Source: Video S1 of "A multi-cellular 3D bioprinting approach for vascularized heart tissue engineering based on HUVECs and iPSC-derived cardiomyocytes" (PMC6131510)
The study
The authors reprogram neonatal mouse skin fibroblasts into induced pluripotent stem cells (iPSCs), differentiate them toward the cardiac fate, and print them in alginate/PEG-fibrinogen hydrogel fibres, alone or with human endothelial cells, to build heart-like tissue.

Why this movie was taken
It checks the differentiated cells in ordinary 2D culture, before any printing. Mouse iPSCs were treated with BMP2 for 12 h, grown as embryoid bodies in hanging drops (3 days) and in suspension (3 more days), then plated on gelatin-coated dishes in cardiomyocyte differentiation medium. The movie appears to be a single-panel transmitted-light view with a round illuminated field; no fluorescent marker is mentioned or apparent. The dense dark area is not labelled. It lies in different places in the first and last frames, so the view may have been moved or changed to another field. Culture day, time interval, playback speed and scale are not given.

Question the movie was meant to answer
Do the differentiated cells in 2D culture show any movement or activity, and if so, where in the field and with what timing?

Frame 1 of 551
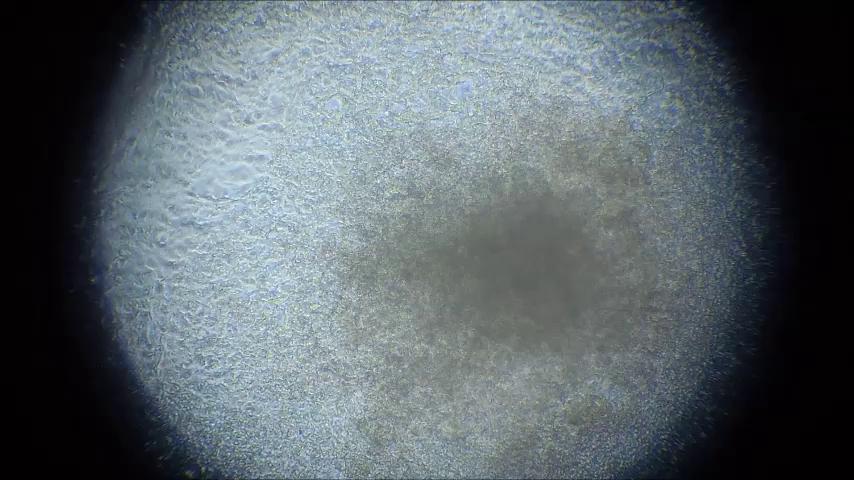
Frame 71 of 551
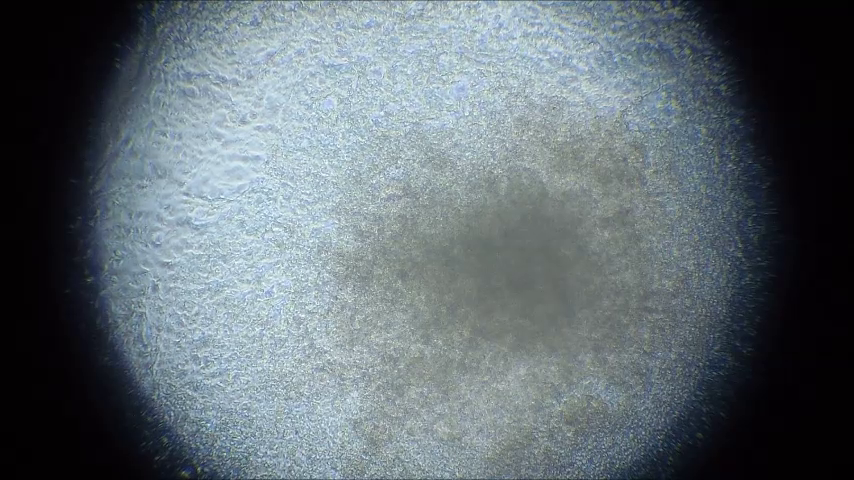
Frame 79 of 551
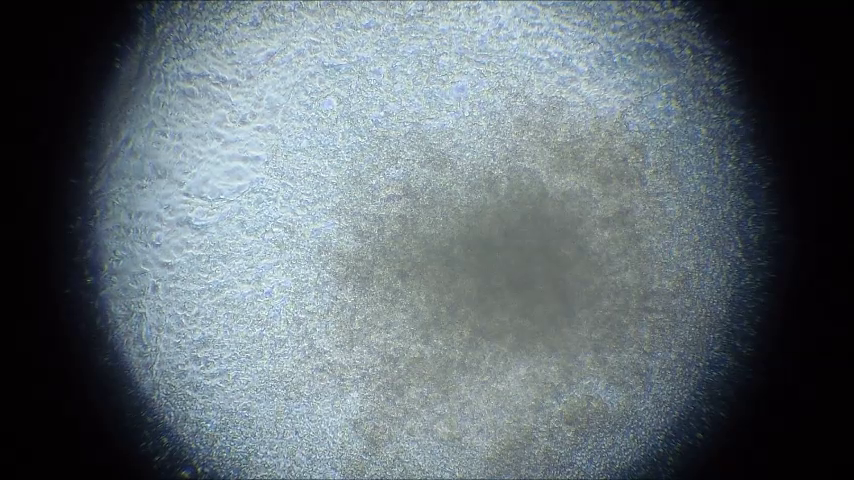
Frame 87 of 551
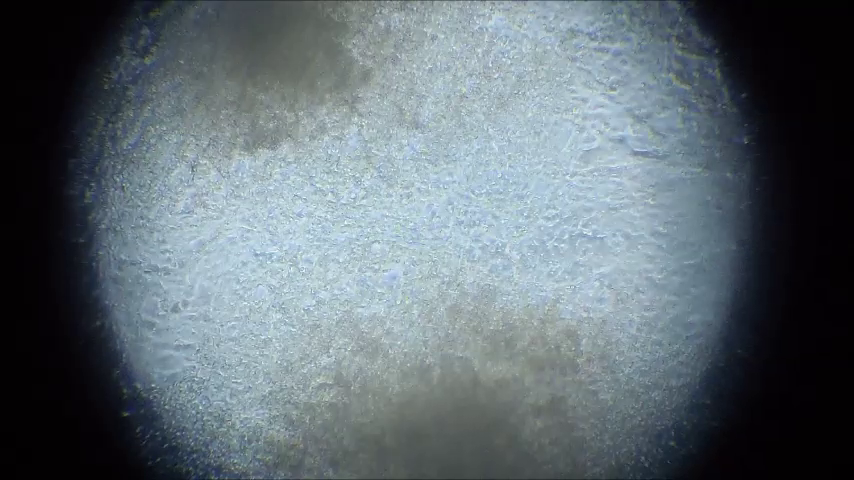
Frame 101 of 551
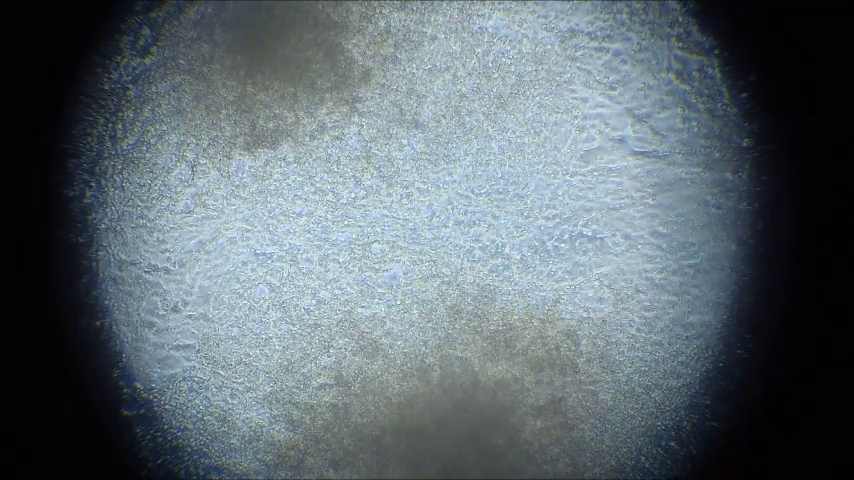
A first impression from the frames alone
One rhythm seems to keep its phase across both cell masses and through every dish move. Seen (timings in the notes): contractions peak at about frames 20, 42 and 65 beside the first core. Second-core beats start near 179, 201, 223 and 246, then at 22-23 frame spacing to 539, with no recorded extra or dropped beat in the undisturbed rests. Calculation: running the second-core beat train backward gives starts near 22, 44-45 and 67, about 2 frames after the first-core peaks. The bridge crossing at 88-94 also falls on that train. Inference: the masses behave as one phase-locked unit, and repeated mechanical handling did not detectably reset the pacemaker. Two independent masses with similar rates could match by chance, because they are never both seen well for many beats, and beats near 85 and 157 were blurred.

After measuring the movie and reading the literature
One contraction wave links two heart-cell clumps
In this one dish of heart cells made from mouse stem cells, two thick clumps share one rhythm but do not twitch together: beats sweep from the first clump's side toward the second, and the rhythm kept time each time the dish was moved.

The decisive tests could not be run: calcium or voltage was not imaged in this dish, the bridge was not cut, and both whole cores are never in view together. What follows is timing evidence from one dish and one pair of cores, probably plated embryoid bodies joined by a thinner outgrowth.

The first reader proposed that both keep one rhythm through every dish move. The rhythm is real and stays locked; the phase relation was misread.

I tracked local deformation after removing camera motion and allowing for a repeated image about every six frames. The second core beats every 22.48 frames, scatter 0.8; the first core's two intervals average 22.8. At 30 frames/s real-time playback, an assumption, this is about 80 beats per minute.

Comparing the same stitched tissue before and after handling, 5 of 5 moves left the rhythm within about one frame, and all rests lie within about 1.3 frames of one steady train. Added false shifts are recovered, and reversed stitching fails. The moves look gentle, so no reset is what one would expect.

The cores do not contract together. The first leads by 6-8 frames, about a third of a cycle; the earlier 2-frame estimate compared peaks with starts. Measured beat by beat, onset is earlier on the first-core side in 19 of 19 readable beats, also in shortening tissue alone. Stitched together, onset runs from the first core through the bridge side to beyond the second core over about 10 frames.

Some measurements are weaker. Two of the 19 beats have poor gradients. The bridge view holds a single beat whose onset was lost in the move; its timing order is present on the left but not in peak times on the right. In the first-core view onset also tracks strain size, though the order survives within strain classes.

One coupled sheet explains this best, about 90%. Chance-matched pacemakers and pure passive pulling are each about 4%. Gap-junction conduction is inference, and a source beyond the first core is not excluded.

The paper uses the movie only to show that large areas contract; I found no rate, wave or coupling in the passages or in Figs 4, 5, S1 and S4. The other two movies cannot test it. Fusion of cardiac masses into one unit with conduction delays is established (PMC5929561; PMC3123623), so this is an ordinary new instance. Calcium imaging of both cores, before and after cutting the bridge, would settle the mechanism.

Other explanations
1) Two independent pacemakers matching by chance: about 4%. Against it: matched bridge tissue on both sides, one continuous stitched onset gradient, and similar periods (22.8 and 22.48). For it: only three first-core beats and one bridge beat; the first reader's backward extrapolation alone has little power, because any phase offset would be accepted.
2) One core beats and passively drags the rest: about 4% as the whole account. Elastic pulling should be nearly simultaneous, but onset is graded over about 10 frames and the order is strong in shortening tiles. Passive stretch surely affects some tiles; force was not measured.
3) Vibration, repeated frames or tracking artefact: about 1%. Exact repeats come every 6 frames, not 22; shuffled and reversed-stitching controls fail as they should.
4) A source outside the field on the first-core side, driving both cores: not excluded; it is a variant of the one-sheet account.
5) A reset hidden by chance re-alignment: very unlikely over 5 of 5 moves within about 1 frame of a 22.5-frame cycle.

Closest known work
Nearest opened: PMC5929561 (passages). Cardiac spheroids fuse into an electrical syncytium with synchronised action potentials within 7 h; delay about 6 ms across a cardiomyocyte spheroid, about 102 ms across a fibroblast spheroid. Same: separate masses become one unit with a delay. Differs: 3D, microelectrode-paced, optical mapping. Left as new: only this instance, a spontaneous label-free contraction map of one pair of mouse iPSC embryoid bodies in 2D.
PMC3123623 (opened by passages): cardiomyocyte networks joined by fibroblasts synchronise with slowed conduction and sometimes lose synchrony. Differs: chip networks, electrical readout.
PMC8178324 (abstract only): shared interval in beating clusters.
PMC8313529 (abstract only): compression raises spheroid beating frequency; sustained load, not brief dish moves.
PMC7511828 (abstract only): motion vectors and excitation in hiPSC-CM sheets; a near relative of the method.

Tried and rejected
Whole-frame difference was dominated by repeated frames and moves. First tile tracking over the whole last rest was swamped by drift; replaced by shorter rests with translation and rotation removed (a check was a failed script). Direct first-core to second-core registration was weak (r 0.29), so views were chained through the bridge view. A check used a wrong offset sign for the first-core view; corrected in checks, where the wrong sign became a negative control. Frame-exact simultaneity of the cores was rejected: 6-8 frames apart. The claim that the bridge view alone shows a clean crossing was narrowed after a check. Intensity traces of the other movies do not bear on the question.

